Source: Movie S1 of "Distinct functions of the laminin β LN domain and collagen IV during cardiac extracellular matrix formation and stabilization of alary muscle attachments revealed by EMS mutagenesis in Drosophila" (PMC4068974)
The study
The authors screened chemically mutagenised Drosophila for embryos with abnormal heart (dorsal vessel) or muscles, and used live reporters to follow heart cells, pericardial cells and alary muscles, the muscle fibres that link the heart to the epidermis.

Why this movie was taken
It is the wild-type control for time-lapse recordings of mutants. One live embryo, stages 15 to 17 (dorsal closure to late embryogenesis), dorsal view, anterior left. Green: Hand-GFP in cardioblasts, pericardial cells, the lymph gland (anterior) and nuclei of circular visceral muscle; the tinC*-GFP cardioblast reporter is also listed. Red: org-1-SM-RFP in alary muscles and some other body muscles, and HLH54F-LVM-RFP in longitudinal visceral muscles. Single two-colour panel, confocal stacks of about 20 sections, 3 µm apart. Printed clock 00:00 to 05:27, apparently hours:minutes, so about 3 min per frame (methods say about 2 min). No scale bar.

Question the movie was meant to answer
In a control embryo, how do cardioblasts, pericardial cells and alary muscles move, and how are they positioned relative to each other over time?

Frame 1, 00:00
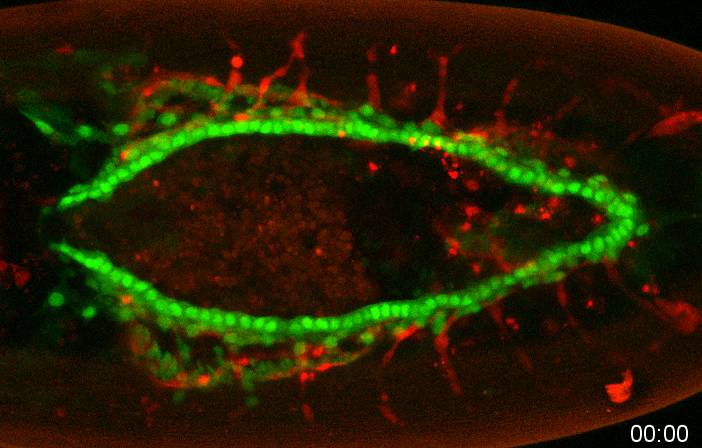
The embryo is building its heart from two mirror-image rows of cardioblasts, one per side. In wild type these mesodermal rows travel to the dorsal midline along with the closing epidermis, then meet and enclose a lumen, forming a tube that pumps hemolymph. Pericardial cells flank the cardioblasts, and segmentally repeated alary muscles tether the heart to the lateral epidermis. This control asks how the three keep their relative positions while the heart moves, a baseline for judging mutants.

At present the heart is still two separate halves, in mid dorsal closure. Each row is already a continuous file, one cell following the next with bright Hand-GFP (tinC*-GFP may contribute), so the cardioblasts are aligned before they meet. The rows converge at both ends, joining in a curve posteriorly but leaving a small gap anteriorly; between them lies a wide opening, probably amnioserosa over yolk-filled midgut. Dimmer Hand-GFP cells along the outer side are probably pericardial cells. Org-1-RFP alary muscles already run as thin, sometimes forked strands from beside the heart rows out to the body wall, so contact seems to precede closure. The paired lateral arcs mixing both reporters are probably midgut visceral muscle: circular-muscle nuclei with HLH54F-RFP longitudinal fibres.

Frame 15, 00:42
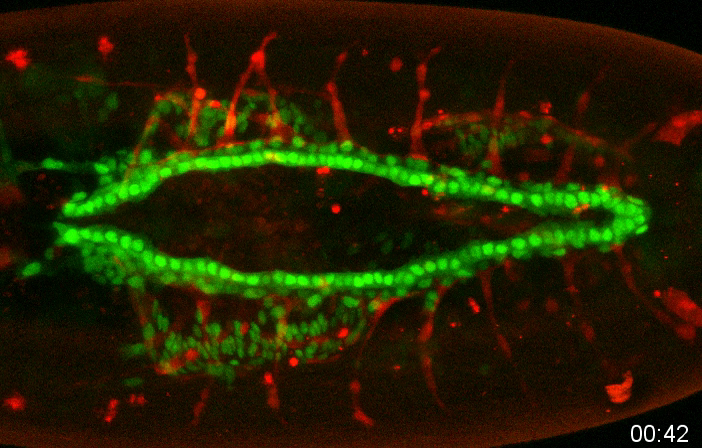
The two cardioblast rows are closing on the midline as intact sheets of cells. At mid-heart the opening has narrowed by roughly 40% at a fairly steady pace, and each row stays a continuous file with no visible gaps or overtaking. The posterior arms now run nearly parallel and the anterior gap has shrunk, but the rows have not fused along their length. Other work attributes dorsal closure mainly to amnioserosa contraction and forces at the epidermal edge. The cardioblasts probably ride with the epidermis, aided by their own protrusions.

The alary muscles lengthen: their inner ends follow the heart toward the midline. Their outer ends do not stay put, but slide toward the head, most in the anterior muscles, by up to nearly a fifth of the opening's starting width, and less farther back. The body wall is therefore already shifting along the heart, perhaps with head involution, and stretching or growth of the muscles must accommodate both movements. Pericardial cells keep pace along the outer flank. Visceral muscle nuclei now spread between longitudinal fibres lateral to the heart, probably on the midgut wall, while the central granular material, likely yolk or amnioserosa, fades, perhaps by sinking out of the imaged depth.

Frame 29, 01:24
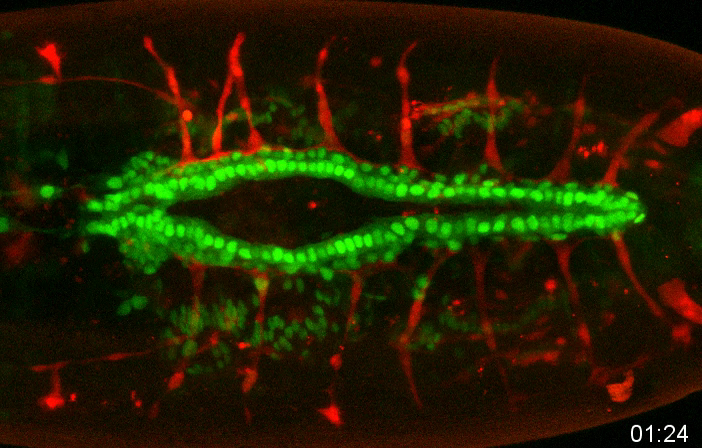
The heart is closing from its ends toward the middle. The anterior cardioblasts have met or nearly met, and the posterior rows now face each other across a narrow slit, roughly half its earlier width in places. An eye-shaped opening persists in the anterior-middle region, where the widest gap has shrunk only by about a quarter. Both rows remain continuous files.

Alary muscle inner ends have broadened into triangular feet, and thin RFP-positive processes run from them along the heart's outer flank beside the pericardial cells, linking neighbouring attachments. This probably spreads the contact over several cells.

Toward the head, the muscles' outer ends and the nearby body-wall muscles keep sliding forward while the cardioblast tip moves slightly back, so the body wall shifts farther relative to the heart, perhaps with head involution. Hand-GFP cells bunch beside the anterior heart, probably including lymph gland. Some visceral nuclei fade, perhaps as the midgut sinks or reshapes.

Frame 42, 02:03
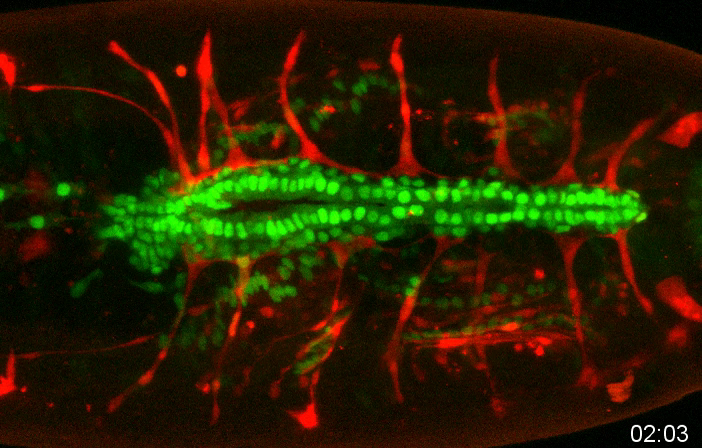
The cardioblast rows are now closing their last large gap. The eye-shaped opening has collapsed to a narrow slit: at its widest, the distance between opposing nuclei has fallen by about half, somewhat faster late in the interval. The anterior junction advanced backward, while the posterior rows, already paired, drew slightly closer, so meeting proceeds from both ends. Facing nuclei do not prove adhesion, and no lumen is resolved.

Along the closing arcs, many cardioblast nuclei are narrow and tightly packed, and they crowd at the opening's front end. The curved files may be taking up their excess length as they straighten, rather than losing cells.

Pericardial cells stay beside the cardioblasts. The anterior alary muscles lengthen and tilt as their outer ends slide headward faster than their feet, while posterior ones barely shift. Their heart contacts therefore persist under probable stretch. The thinnest, most headward strand on each side may instead be a thoracic alary-related muscle, since these link the body wall to the gut (PMC10822924), and on one side it heads toward the gut rather than the heart. Visceral nuclei and longitudinal fibres regroup into curved and straight bands, probably as the midgut folds beneath.

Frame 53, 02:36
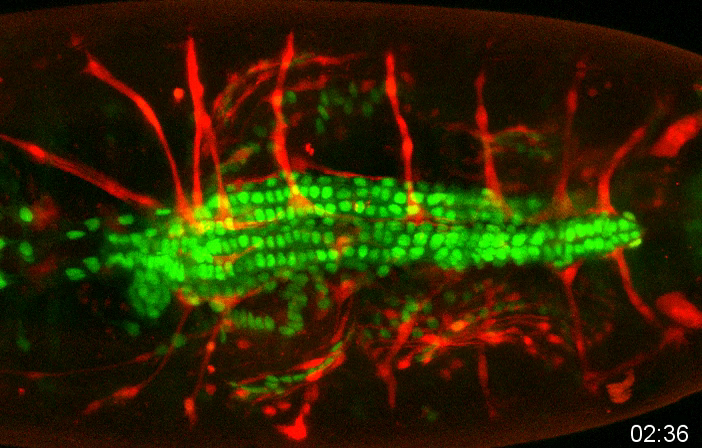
The heart has closed its last large gap and is now two parallel cardioblast rows, facing each other along most of its length. The slit shrinks quickly until about 02:18, and by 02:24 only a thin, dark seam separates the nuclei. The rows are paired, but a sealed lumen is still not resolved.

Once closed, the heart begins to move sideways: it shifts slightly at 02:24, shows small doublings near its ends at 02:27, and is clearly recorded twice at 02:33 and 02:36. The apparent four rows are therefore not new cells but almost certainly one heart caught at two positions during a stack, with duplicated alary feet. At 02:36 one copy lies near the midline and the other about a heart width to one side. The offset is largest in the anterior and middle heart and vanishes at the posterior tip, while the body outline and outer alary ends barely move. This suggests that internal tissues swung sideways, perhaps from early muscle twitches or gut movement. The alary feet shift with the heart, so their contacts withstand it.

Before this, the anterior alary muscles straighten as their outer ends continue sliding headward. Visceral fibres form new arcs and fans, consistent with midgut folding, and Hand-GFP cells beside the anterior heart, probably lymph gland, form a compact lobe.

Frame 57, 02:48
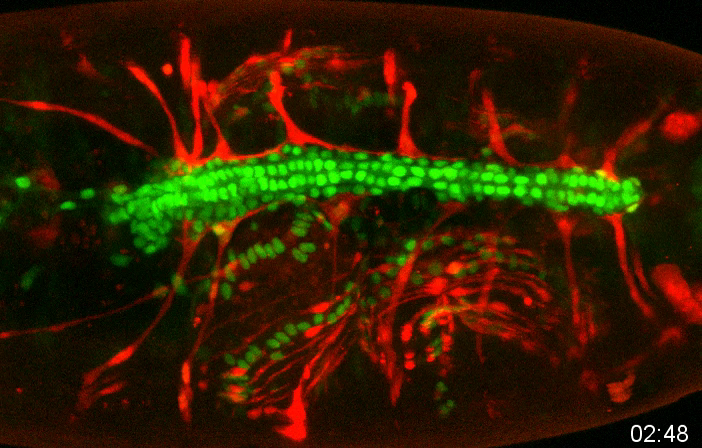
The closed heart is being rocked sideways as one tethered unit, to both sides of the midline. The two cardioblast rows reappear singly near the midline by 02:39, swing about a heart width past it at 02:42 with some doubling, return to the midline by 02:45, and bow nearly as far toward the opposite flank by 02:48. This confirms that the extra rows were motion, not new cells. The rows stay paired throughout and the posterior tip moves roughly half as far, so cardioblast cohesion withstands the pull.

Pericardial cells and alary feet travel with the heart. At 02:48 the alary muscles on the near side span a shorter distance, while several on the opposite side lengthen, as expected of compliant tethers. The RFP-positive processes between feet form scalloped arcs, suggesting tension shared along the flank. Jagged or offset alary strands probably reflect movement during the stack, not breakage.

Beside the heart, longitudinal visceral fibres splay into broad fans alongside rows of circular-muscle nuclei, so a shifting or bulging midgut may push the heart. Body-wall twitches or alary contraction could also contribute; heartbeat is not demonstrated.

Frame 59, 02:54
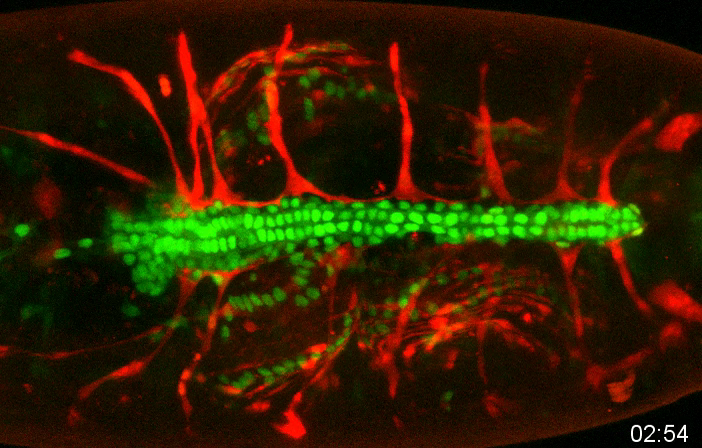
The heart is swinging back toward the midline and straightening, so its sideways bow was reversible. Most of the return comes after 02:51. Mid-heart cardioblasts travel about twice as far as those at the posterior tip, yet the two rows stay paired, and pericardial cells hold their flanking positions.

The alary muscles absorb this movement without visible loss of contact. On the side the heart is leaving, they lengthen and straighten, and strands that looked broken or offset now form continuous lines from foot to body wall, confirming that those breaks came from movement during the stack. On the opposite side several spans shorten and one anterior strand looks kinked, probably from slack. Scalloped RFP-positive processes still link neighbouring feet.

The midgut rearranges too: visceral nuclei spread along the arc on the side being vacated, while the opposite fibre fan compresses. Gut contents shifting between sides could therefore push the heart, although body-wall or alary contraction could also contribute.

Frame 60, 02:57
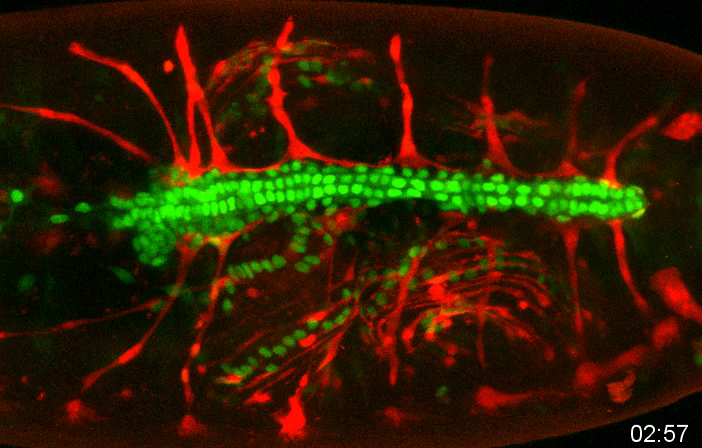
The heart swings away again within one 3-minute step, bowing back toward the flank it approached at 02:48, so the return at 02:54 was part of a back-and-forth motion. Mid-heart cardioblasts move farther than the posterior tip, but brighter and dimmer nuclei keep their order and opposite-row neighbours, so the paired rows move without visible slippage.

Alary feet travel with the heart while outer ends move far less. Spans on the approached side shorten by roughly a sixth, one becoming bumpy, probably from slack or active shortening; clear opposite strands lengthen. A dark space widens along the trailing mid-heart, where pericardial nuclei are sparse and alary contacts are hard to follow, so local detachment cannot be judged.

Circular-muscle nuclei just beside the anterior heart shift with it, and the trailing-side fibre fan spreads again. That coupling favours midgut movement as the push, though alary or body-wall contraction remains possible.

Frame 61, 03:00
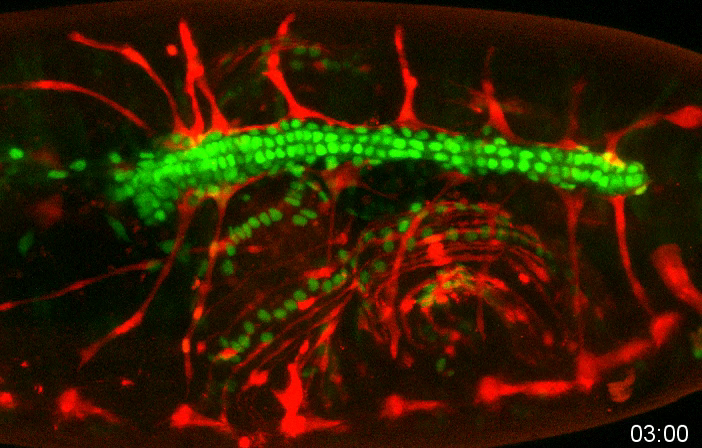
The heart and midgut are swinging farther toward the same flank, extending the bow of 02:57 rather than reversing it. Mid-heart cardioblasts still move farthest, but the posterior tip now shifts more than half as far. Alary outer ends also shift slightly the same way, and body-wall muscles on the trailing side become more visible. The embryo has therefore probably rolled a little, adding to the internal swing.

The alary muscles take up the remaining difference. On the approached side several shorten by roughly a fifth to a quarter, while traceable opposite strands lengthen, with no clear break. The mid-heart foot left uncertain at 02:57 is now a distinct triangle with an outward strand and a thin posterior process, so this attachment appears to persist.

Nearby circular-muscle nuclei travel about as far as the heart, supporting mechanical coupling, but a roll or body-wall contraction could move both; the midgut need not be the pusher. The cardioblast rows remain paired.

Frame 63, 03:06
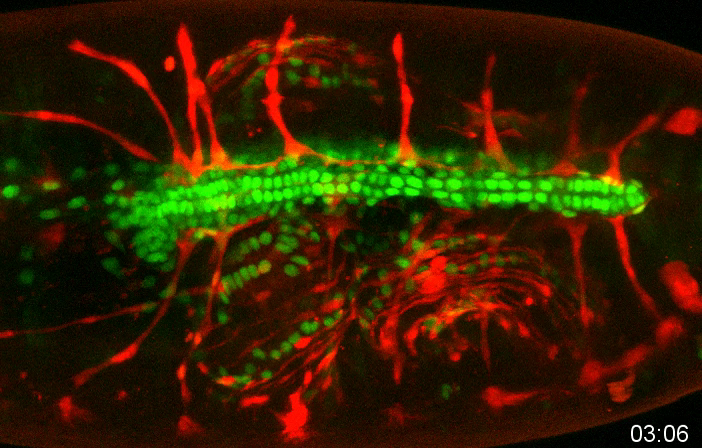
The heart has swung back toward the midline and straightened, so the bow of 03:00 was again reversible. More of the return comes before 03:03 than after. Mid-heart cardioblasts travel about twice as far as the posterior tip, but the two rows stay paired.

The alary muscles again act as compliant tethers. On the side the heart leaves, the mid-heart spans lengthen by roughly a quarter to a third, while several opposite strands shorten. Their outer ends shift much less, in the same direction, and opposite body-wall muscles dim, supporting a small roll that is now reversing.

Visceral fibres and nuclei spread on the vacated side as the opposite gut arcs move away from the midline. Gut and heart thus still move together, without showing which drives the other.

The second row of visceral nuclei and the hazy Hand-GFP beside the heart are probably movement during the stack. The mid-heart alary foot also appears twice, so its apparent separation from the cardioblasts is not evidence of detachment.

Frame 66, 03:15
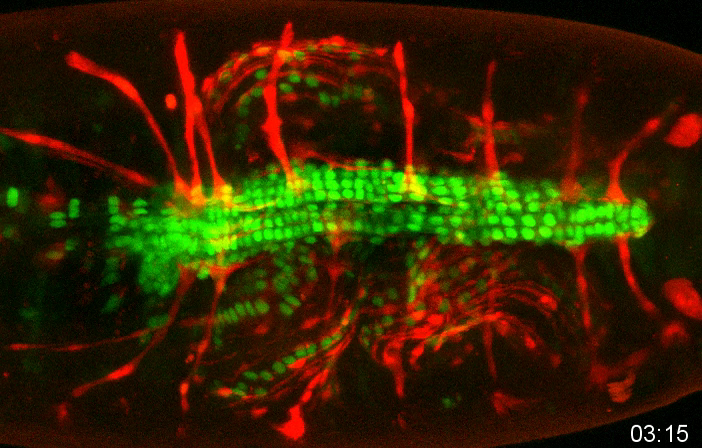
The heart is swinging again: it moves slightly back toward the flank it occupied at 03:00 by 03:09, reverses by 03:12, then moves strongly toward the opposite flank by 03:15. The extra cardioblast rows at 03:09 and 03:15 are the same heart recorded at two positions during a stack. At 03:12 it is a single pair again, so neither division nor separation is involved.

At 03:15 the recorded positions lie nearly a heart's width apart mid-heart and merge at the posterior tip, which moves less. Cells toward the head also appear repeated, so movement reaches beyond the heart.

Alary feet shift with the heart. Clear spans on the side it leaves lengthen by roughly a sixth, while several opposite spans shorten. Feet overlying cardioblasts reflect motion, not invasion. Visceral fibres spread on the vacated side as the opposite fan compresses. Outer alary ends shift slightly the same way and body-wall muscles on the approached side dim, so a small roll probably contributes alongside gut or muscle contraction.

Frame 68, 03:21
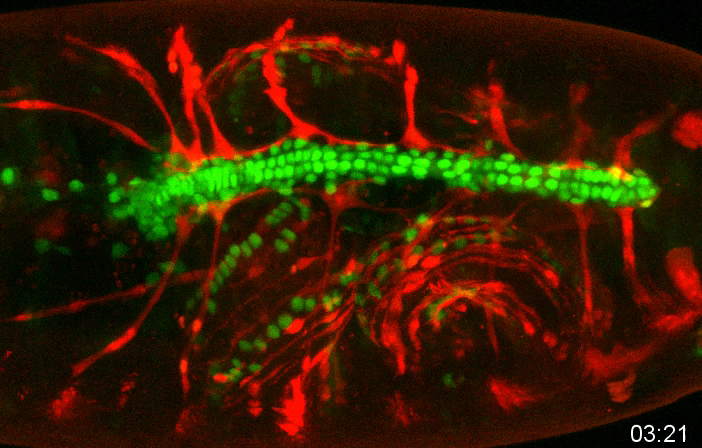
The heart has reversed again and bows back toward the flank it occupied at 03:00. It is a single pair of cardioblast rows by 03:18 and moves farther by 03:21, so the doubling at 03:15 left no lasting separation. Mid-heart cells swing farther sideways than the posterior tip, which also jerks tailward at 03:18, dragging its alary feet, and then mostly recoils. Lengthwise pulling therefore acts on the heart as well as sideways motion.

Alary spans on the approached side shorten by roughly a third. One becomes thick and jagged, from slack, active shortening or movement during the stack, while traceable opposite spans lengthen. The mid-heart foot on the trailing side is again a distinct triangle, joined to its outward strand and a thin posterior process, which strengthens the case for persistent attachment. RFP-positive processes bridge neighbouring feet, with pericardial cells still beside the cardioblasts.

Visceral fibres fan into nested arcs on the vacated side as the opposite arc flattens, and body-wall muscles reappear there. Gut movement and a small roll both remain plausible drivers.

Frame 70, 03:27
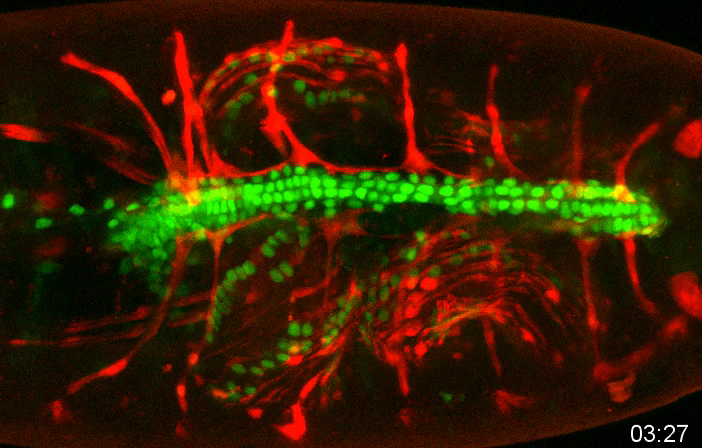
The heart is recoiling toward the midline and straightening, which reverses the bow of 03:21. Mid-heart cardioblasts make most of their return by 03:24, while the posterior tip moves mainly afterward. It ends up having moved nearly as far, so the swing appears to pass tailward along a flexible tube. Nearby posterior body-wall muscles shift the same way and those at the approached edge dim, so a local body twitch or small roll probably contributes.

The cardioblast rows stay paired, with smaller, more widely spaced nuclei, probably pericardial cells, holding both flanks mid-heart.

On the vacated side, mid-heart alary spans lengthen by about a fifth to a quarter while their outer ends barely move. The strand that looked split and double-footed at 03:24 is continuous again, though still bumpy, so it did not break. The opposite mid-heart foot also persists as its span shortens.

Visceral fibres and nuclei spread into the vacated side as the opposite fan flattens, so gut and heart remain coupled.

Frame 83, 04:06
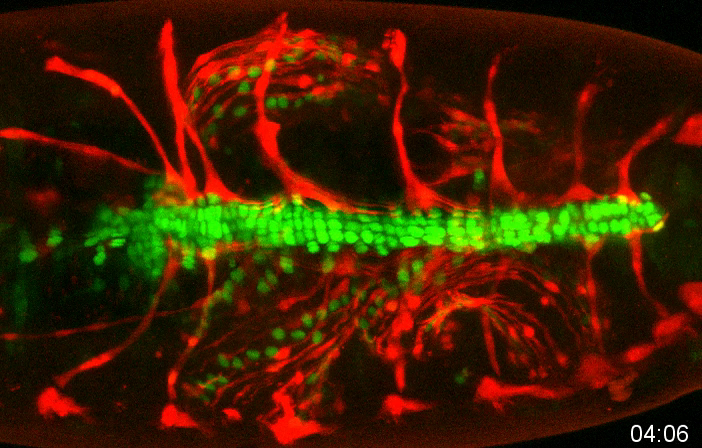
The heart makes small, repeated excursions through much of this interval, then a larger one that ends past the midline. It is recorded twice at 03:36 and partly again at 03:45, shifts about half a heart width toward the flank of 03:00 at 03:51, returns by 03:54 and lies steady and nearly straight through 04:00. At 04:03 it is caught at two positions about a heart width apart, and by 04:06 it bows modestly the opposite way. Mid-heart cardioblasts move more than the posterior tip, and the extra rows again almost certainly reflect movement during the stack.

The mid-heart alary muscle on the side left behind bends less at 04:06 as its span lengthens, though a small spur remains. By 03:48 its foot has drawn out into a thick tailward branch, which persists while the heart is steady and lengthens further by 04:06. This is probably remodelling or spreading of the contact under repeated pull, leaving small gaps against the pericardial cells.

Body-wall muscles on the approached side brighten at 04:06 rather than dim, so a simple roll does not explain this swing; contraction or a depth shift may contribute. Hand-GFP cells, probably lymph gland lobes, now flank both sides of the anterior heart. The midgut arcs change little overall.

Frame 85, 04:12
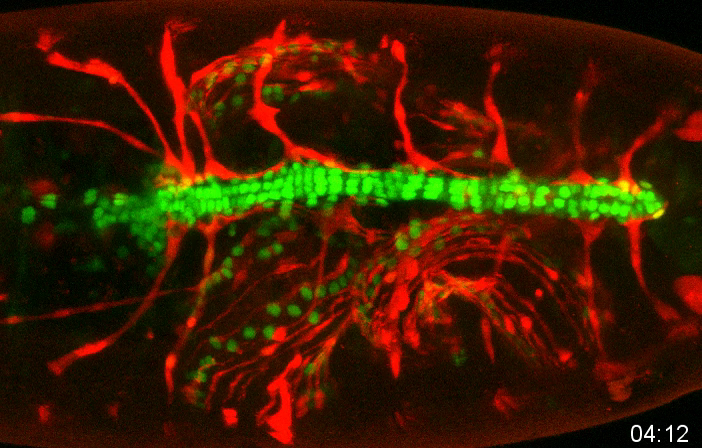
The heart swings back across the midline and bows toward the flank it approached at 03:00, reversing the 04:06 displacement. Mid-heart cardioblasts make most of the move by 04:09, when the extra rows again reflect motion during the stack. By 04:12 they form one pair with nuclei facing each other in ladder-like order, while the posterior tip moves little.

On the approached side the mid-heart alary span shortens by about a quarter and its kink returns. Its tailward branch persists but is thinner and lies closer to the heart, so the earlier thickening and gaps partly reflected pull rather than lasting remodelling alone. On the trailing side the triangular foot reappears, its tip still reaching the heart while its posterior process spans a dark gap, supporting persistent attachment.

Visceral fibres and nuclei spread into the vacated side as the opposite arc flattens. Trailing-side body-wall muscles dim, opposite to what a simple roll predicts, so gut movement, local contraction or a depth shift fits better.

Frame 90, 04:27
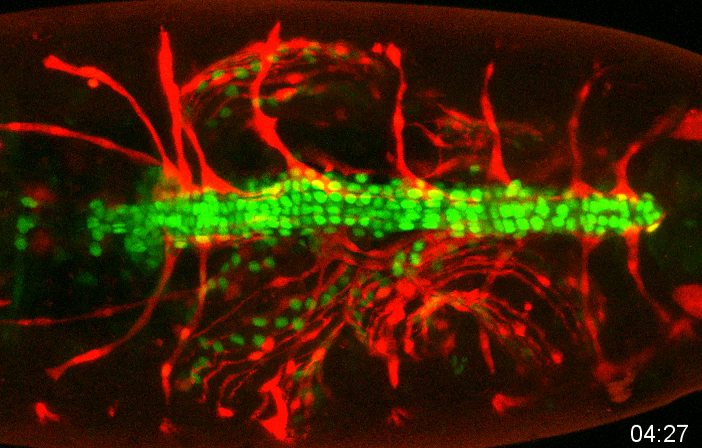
The heart holds its bow through 04:21, then swings back toward the midline within a few minutes. Extra cardioblast rows at 04:24, fewer by 04:27, again probably record one heart at several positions during a stack. Mid-heart cells move much farther than the posterior tip. Alary feet overlying cardioblasts are likewise probably displaced images, not invasion.

At 04:15 the midgut, several outer alary strands, the lymph-gland region and the posterior tip appear doubled or as repeated steps while the mid-heart stays sharp. Because sections at different depths are recorded at different moments, the mid-heart may simply have been imaged while still; this does not show that gut and body wall moved without it.

As the heart returns, the mid-heart alary foot on the side it leaves stays traceable, as does the opposite one, and neither contact visibly breaks. The visceral arc on the vacated side, compacted at 04:18–04:21, reopens into separate fibres and nuclei. Body-wall muscles on the side opposite the bow are bright at 04:15–04:18, dim by 04:21, brighten slightly as the heart swings toward them at 04:24, and are dim again by 04:27. Their pulses therefore come with the heart bowed as well as returning, which argues against a simple roll and suggests recurrent contraction or depth shifts.

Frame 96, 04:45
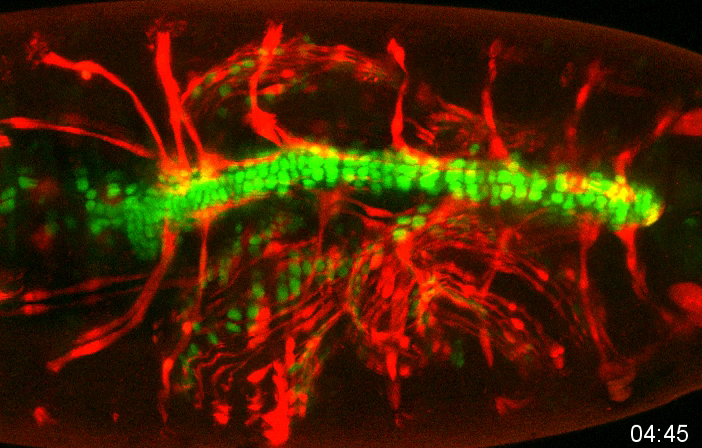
The heart is still being swung by intermittent movements: it stays near the midline through most of this interval, then bows by 04:45 toward the flank it occupied at 03:00 and 04:12. Its brief double appearance at 04:36 resolves into one pair of cardioblast rows by 04:39, so this was another excursion during a stack. Most of the final bow comes after 04:42 and is far greater mid-heart than at the posterior tip.

On the approached side, the mid-heart alary foot, drawn into a long tailward branch at 04:30–04:33, flattens against the heart. That span and the next one back shorten by roughly a sixth, so the branch's shape partly depends on pull. The opposite foot follows the heart, its process bridging a dark gap, again supporting persistent attachment.

Visceral fibres and nuclei spread into the vacated side, though streaked nuclei show the gut moving too. Body-wall muscles there brighten at 04:30 and 04:39, when the heart lies near the midline, and dim at 04:45, suggesting recurrent contraction or depth shifts linked to the swing.

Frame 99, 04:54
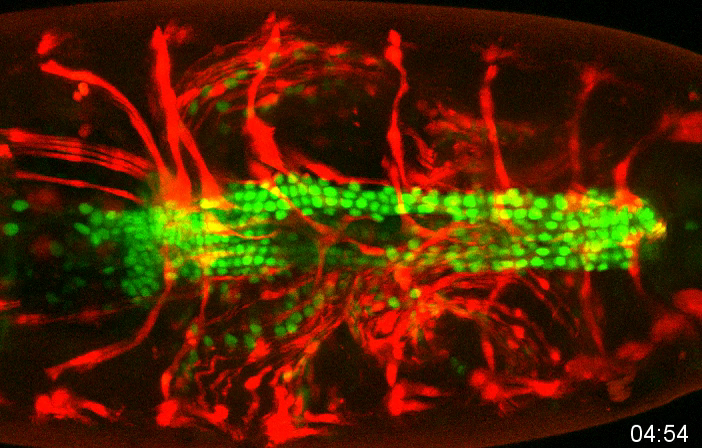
The heart wavers and then is thrown strongly toward the opposite flank. It recoils partway to the midline by 04:48, bows back by 04:51, then swings across within one stack by 04:54. The extra cardioblast rows are therefore almost certainly the same heart recorded at two positions, here more than a heart's width apart anteriorly and merging at the posterior tip. The second copy is dim mid-heart, perhaps because that part was moving or lay deeper; it is not evidence of cell loss.

On the side the heart leaves, traceable alary spans lengthen while outer ends barely move. The RFP-positive strands now crossing the cardioblasts are probably stretched feet recorded at the second position, rather than new bridges across the heart.

Body-wall muscles along the approached edge brighten sharply, and anterior fibres appear as repeated strands. The visceral arcs keep their overall layout. This favours body-wall contraction or a depth shift over a simple roll or gut movement alone.

